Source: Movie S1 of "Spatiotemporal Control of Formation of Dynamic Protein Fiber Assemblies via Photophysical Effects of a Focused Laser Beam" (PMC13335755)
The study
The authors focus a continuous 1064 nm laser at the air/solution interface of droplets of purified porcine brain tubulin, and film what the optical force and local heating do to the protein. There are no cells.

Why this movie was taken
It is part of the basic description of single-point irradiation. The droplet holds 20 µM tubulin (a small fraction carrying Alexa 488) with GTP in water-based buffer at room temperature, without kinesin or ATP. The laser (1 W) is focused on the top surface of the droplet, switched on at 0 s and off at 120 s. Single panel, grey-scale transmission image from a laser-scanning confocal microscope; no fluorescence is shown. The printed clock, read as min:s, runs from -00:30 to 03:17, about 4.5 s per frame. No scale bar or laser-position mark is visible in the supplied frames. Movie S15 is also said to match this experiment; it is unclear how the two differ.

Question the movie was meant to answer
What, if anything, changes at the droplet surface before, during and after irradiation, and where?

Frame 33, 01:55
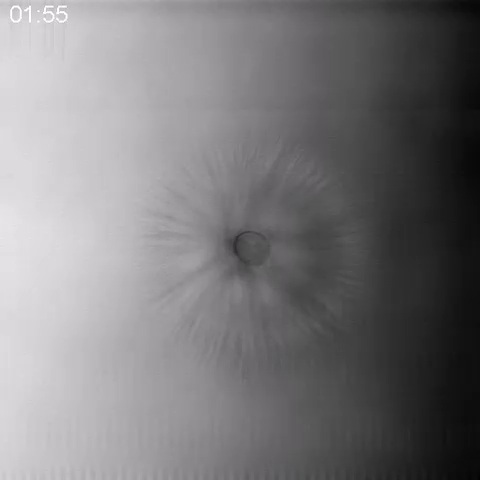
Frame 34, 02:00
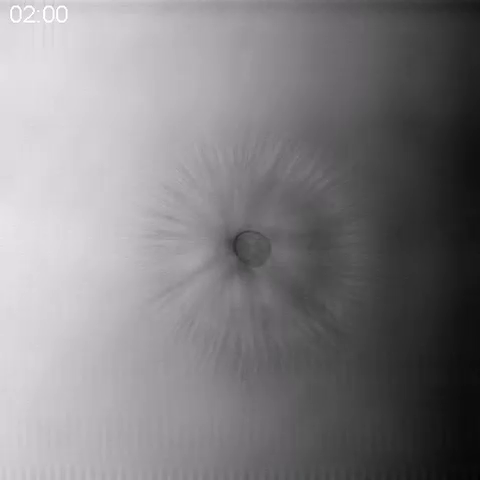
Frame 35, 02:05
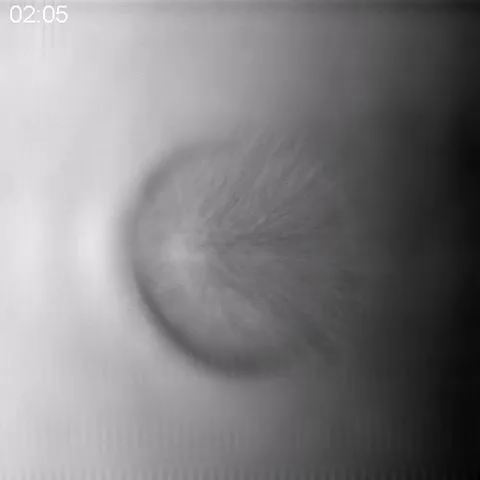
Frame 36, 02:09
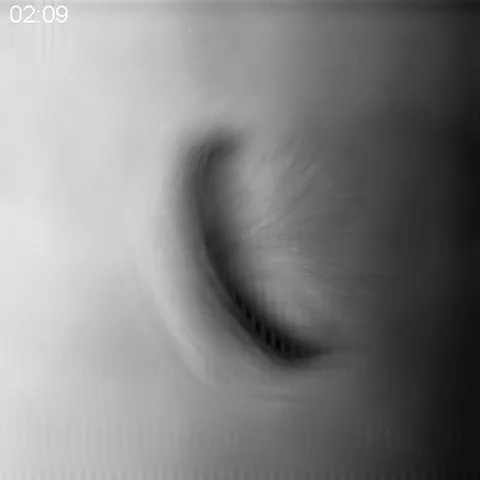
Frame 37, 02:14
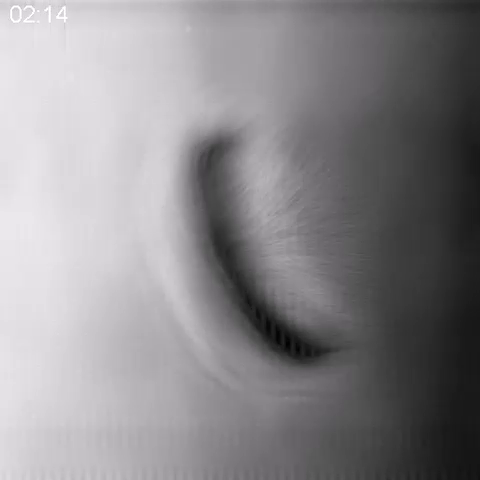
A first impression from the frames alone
Two-stage collapse after nominal switch-off: the centre shifts first inside a nearly fixed rim, then the rim moves the opposite way. Seen: at 02:05 the streaks converge on a point far to the left of the former ring, while the left rim stays almost where it was at 02:00. By 02:09 that rim, now a dark crescent, has moved well inward to the right, and the convergence point has partly returned. A rigid drift or a simple symmetric contraction would move centre and rim together or keep them concentric. Inference: the laser kept the protein sheet taut. Its loss first let the centre bow or slide, and the sheet then tipped or buckled. One candidate is outward surface flow from the hot focus: heating usually lowers the surface tension of water, so flow could stretch the sheet and help align its streaks. Radiation pressure, a pinned bubble or a flattened droplet surface could also supply the hold.

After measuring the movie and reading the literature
Released protein umbrella tips over after laser off
When the laser is turned off, the shallow umbrella of protein fibres it was holding at the droplet surface lets go and tips on edge; in one recording its centre appears to move before its rim, but that order was not seen in the two other recordings checked.

Under the laser, tubulin grows into a disc of radial microtubules at the top of a droplet. The first reader saw the centre move left after switch-off inside a still rim, then the rim move right and the centre partly return, and read this as a taut sheet losing tension.

What speaks against a strong claim comes first. The centre-first order appears in one recording and in 0 of 2 others: in the polarised-light movie the dark cross and outline move left together, and in the dilute sample the central hole stays within 6 px of the outline's midpoint in the first moving frame. The return of the centre is not confirmed either. With the same right-hand streaks in every frame, it moves steadily left: 247.8, 234.3, 231.2 and 227.5 px. And my own simplest reading, a rigid tilt, is not enough alone: the ring at 02:05 allows 8-29 degrees, which for the later depth of about 30 px gives only 4-15 px of shift.

What is seen in the main movie is a leftward shift of the streak centre of 18-55 px at 02:05, depending on the streaks used, or 13.5 +/- 9 px in the farthest-right set. The dark ring is still round then. By 02:09 the left rim has moved 77 px right. The unfiltered copy agrees for the first step.

The fluorescence movie shows the left side leaving the optical section while the right stays near, although its edge moves in 27 px and back. Later the section is a curved arc, 26-31 px deep on a 260-px chord. The body is therefore a shallow cap that ends on edge; 2 of 3 recordings do this. In a tipping cap the apex moves before the rim narrows noticeably (model), so some of the two-stage look is expected. The remainder may be bending, sliding or blur; two frames 4.5 s apart with failed patch matching cannot decide.

Cause is untested: no tension, flow or height was measured, and heating and optical force are not separated.

The authors already describe release with umbrella-like rotation and mention elastic deformation in kinesin samples. Fig. 1 jumps from 120 to 150 s, and Figs S1, S3 and S6 add nothing on release. What remains new is a small, unrepeated detail, so I score it low.

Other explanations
1. Tension loss, centre bowing first, then tipping (first reader). For: the 18-55 px shift in a still round ring exceeds the rigid prediction in the wider masks; the authors mention elastic deformation on release in kinesin samples. Against: 0 of 2 other recordings show it; no return with matched streaks; no strain could be measured. Bowing of some kind about 35%; tension from the laser untested.
2. Whole-body slide plus tilt. For: S3 cross and outline move together. Against in S1: the left rim hardly moves at 02:05. About 20% as a contributor.
3. Blur and streak selection exaggerate the shift. For: 13.5 to 55 px depending on mask. Against: uniform blur alone moves the fit by 2 px at most. About 40% as a contributor.
4. Marangoni outflow as the hold. Heating of about 20 K at 1 W is estimated from 0.1 W data; the authors suggest convection for alignment. No tracers; untested.
5. Optical trapping as the hold: the authors' view; not separated from heat here.
6. Stage or focus step, or splicing. Against: S15 shows the same without filtering; left and right of the object behave differently. Below 5%.
7. Sliding of stacked layers, as S4/S5 suggest by eye; no second layer seen in S1/S2. About 5%.

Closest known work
Nearest, opened: PMC13335755 (source). Same experiment and same release, described as umbrella-like rotation; it gives no centre or rim positions. What is left as new is a small first shift of the centre in one recording, not repeated. PMC7147791 (opened, passages): radial microtubule spherulites in evaporating droplets; same radial order, no laser or release in the passages read. PMC13624651 (opened, passages): laser-heated particle-capped droplets, surface flow and apex flattening; no released protein cap in the passages read. PMC8397335 and PMC6018151 (not opened, abstract openings only): light-driven Marangoni flow; buckling of motor-driven actomyosin sheets.

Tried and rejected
My earlier statement that the centre does not swing back relative to the rim midpoint: withdrawn, since it mixed masks and channels (all-streak values would give a return from 64 to 49 px left); replaced by the matched-mask test. Rigid tilt as a full account: fails for the wider masks. Patch matching 34 to 35: failed. Streak-tip outline in frames 35-36: confounded by the dark rim. S3 and S5 as repeats of the order: rejected. Literature searches: no closer case.

